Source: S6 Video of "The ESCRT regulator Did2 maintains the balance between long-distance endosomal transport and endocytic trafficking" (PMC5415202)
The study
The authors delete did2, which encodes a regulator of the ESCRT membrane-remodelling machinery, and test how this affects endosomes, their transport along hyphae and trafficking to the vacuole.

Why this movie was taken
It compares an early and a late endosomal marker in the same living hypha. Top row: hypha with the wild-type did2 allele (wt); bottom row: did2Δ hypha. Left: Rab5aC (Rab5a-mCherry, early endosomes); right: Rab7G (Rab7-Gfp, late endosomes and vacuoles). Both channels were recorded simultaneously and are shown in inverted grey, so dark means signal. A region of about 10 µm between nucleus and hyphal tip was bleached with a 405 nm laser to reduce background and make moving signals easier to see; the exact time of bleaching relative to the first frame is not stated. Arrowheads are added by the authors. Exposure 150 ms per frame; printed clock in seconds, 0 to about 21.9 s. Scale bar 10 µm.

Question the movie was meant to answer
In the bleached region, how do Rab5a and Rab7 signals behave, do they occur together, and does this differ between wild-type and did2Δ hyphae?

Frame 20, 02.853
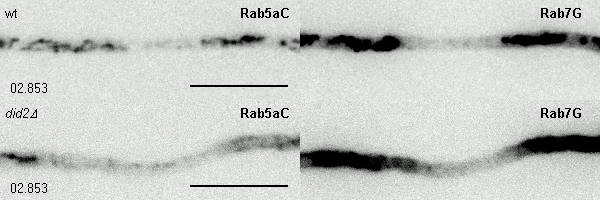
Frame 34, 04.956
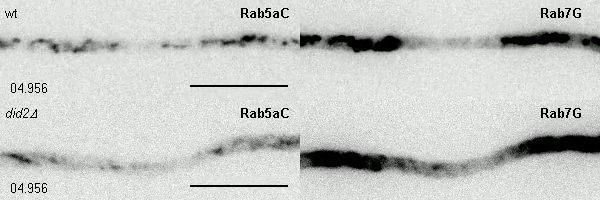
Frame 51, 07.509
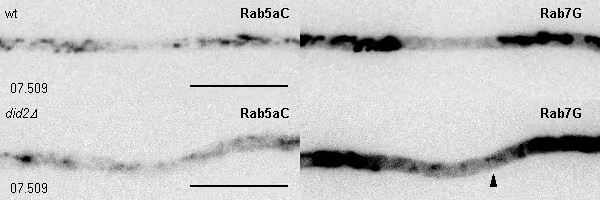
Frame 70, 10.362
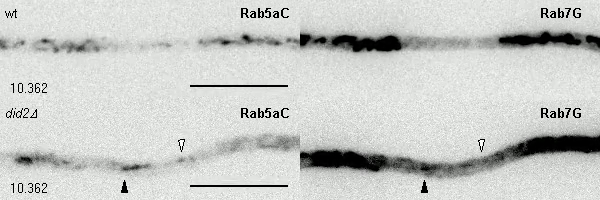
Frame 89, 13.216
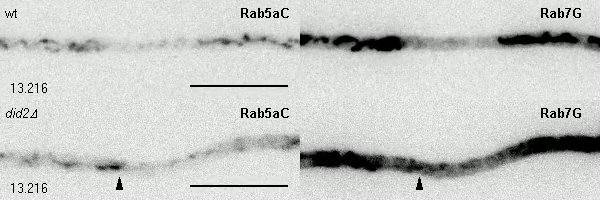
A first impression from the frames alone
Rab7 rides at the leading end of a 2-3 µm Rab5a streak, not along all of it. In the frames, a compact Rab7 spot and a longer dense Rab5a streak travel together for about 6 µm at roughly 2 µm/s, with the Rab7 spot at the front. At this speed an endosome moves only about 0.3 µm in a 150 ms exposure, so motion blur cannot produce the streak. Inference: this could be one elongated endosome whose Rab7 domain is polarised, an unresolved train of endosomes with only the leader converted, or a Rab7 compartment towing Rab5a membranes. A polarised domain would suggest that Rab conversion starts locally and stays incomplete without Did2, which is more specific than simple co-occurrence.

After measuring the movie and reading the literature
Late-endosome spot leads one early-endosome streak
In one carrier of one mutant fungal hypha, a small spot of the late-endosome marker Rab7 travels at the front of a roughly 2 µm streak of the early-endosome marker Rab5a; the spot was already moving with only a little Rab5a before the streak formed behind it, so a convoy is somewhat likelier than one half-converted endosome, but the movie cannot settle this.

What could not be tested comes first: this movie cannot show whether the Rab5a streak is one membrane or several, and no other movie opened has both markers. Everything below rests on one carrier. Of three arrowheaded did2Δ carriers, one shows Rab7 in front, one moving right has Rab5a level with or ahead of Rab7, and one is too dim in Rab7 to read. So "Rab7 leads" is a description of one event, not a rule.

That event is real. Between frames 55 and 72 a Rab7 spot about 0.7 µm wide moves at 2.4 µm/s at the front of a Rab5a streak about 1.9 µm long. The Rab5a centre lies behind Rab7 in 18 of 18 frames, by 0.64 µm on average. Rab7 in the tail is about 15% of that at the front, weak but perhaps not zero. Channel offset is at most about 0.2 µm, and blur would give only about 0.36 µm.

The history of the streak argues mildly for a convoy. At frames 45-50 the Rab7 spot already moves, before the streak exists. A slow Rab5a patch waits ahead and another Rab5a element follows. Rab5a at the spot rises from 15 to 38 where they meet. The streak's tail is slower than its front, and pieces leave separately after the stall. In wild-type S3, thick Rab5a tracks fan out into parallel ones, so bundled movement does not need did2 deletion (judged by eye).

Two checks went against this reading. The Rab7 spot was not free of Rab5a beforehand: signal was 15 against -4 in 65 time-shifted controls, of which 2% reached it. And the lengthening of the streak is clear with fixed thresholds (0.47-0.58 µm/s) but shrinks to about 0.2 at the highest relative ones. A mixed Rab5a/Rab7 endosome that other Rab5a endosomes joined or followed fits all the data; so does a stretched endosome with a Rab7 end, less well. I put the convoy at about 55%. Separate membranes, towing and any role of Did2 are inference.

The source paper plots this carrier in Fig 6D, thick in Rab5a and thin in Rab7. It discusses Rab7 domains on hybrid endosomes with failed fission, and Fig 7C draws a partial Rab7 arc on the aberrant endosome. In worms, late ESCRT loss gives Rab5/Rab7 overlap, read as incomplete conversion. What remains new is the order and length in a single carrier: a real detail of a known phenomenon, with no mechanism shown.

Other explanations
One elongated endosome with a polar Rab7 domain: about 27%. For: continuous streak, weak Rab5a under the Rab7 spot from the start, Rab7 weak along the tail, modest lengthening at relative thresholds; Fig 7C draws a Rab7-marked arc on an aberrant early endosome. Against: streak appears where separate signals meet, front and tail speeds differ. Fusion of incoming elements with the leader would fit both. 
Rab7 compartment tethered to and towing Rab5a membranes: about 14%. For: Rab7 moves first. Against: no tether resolved, tail falls behind. 
Channel offset: under 3%; offset at most 0.2 µm, mean lag 0.64 µm. 
Motion blur: under 1%. 
Uniform Rab7 hidden by background: equal Rab7 excluded, weak tail Rab7 not. 
General rule that Rab7 leads: not supported, 1 for and 1 against of 2 readable carriers.

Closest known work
Nearest opened: PMC5415202 (source, opened): same carrier in Fig 6D and a model with a partial Rab7 domain; left as new are only the Rab7 front position and the longer Rab5a streak in 1 carrier. 
PMC11914609 (opened, passages): late ESCRT knock-down in C. elegans gives RAB-5/RAB-7 overlap, read as conversion initiated but not completed; no front-positioned Rab7 on a moving streak in passages read. 
PMC2884189 (opened, passages): A. nidulans DidB and Vps32 on motile early endosomes, Vps32 tubules; no Rab5/Rab7 order in passages read. 
PMC12203935 (opened, passages): review of ESCRT and Rab conversion. 
PMC8041880, PMC4148197, PMC9882315: search listings only, not opened.

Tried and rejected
Rejected: channel offset (11, 32), blur (19), repeated frames (1). Tried and withdrawn: my own claim that the Rab7 spot had almost no Rab5a before joining; a control at shifted times shows weak Rab5a there (32). Tried and weakened: streak growth, which is threshold-dependent (32). Not usable: bleach flash for registration, too broad and unequal between channels (6); Rab7 position through the reversal, because another Rab5a carrier merges at about frames 85-92 (7, 15); open-arrowhead carrier, Rab7 too dim (19); S4 and S7, one marker each (16).

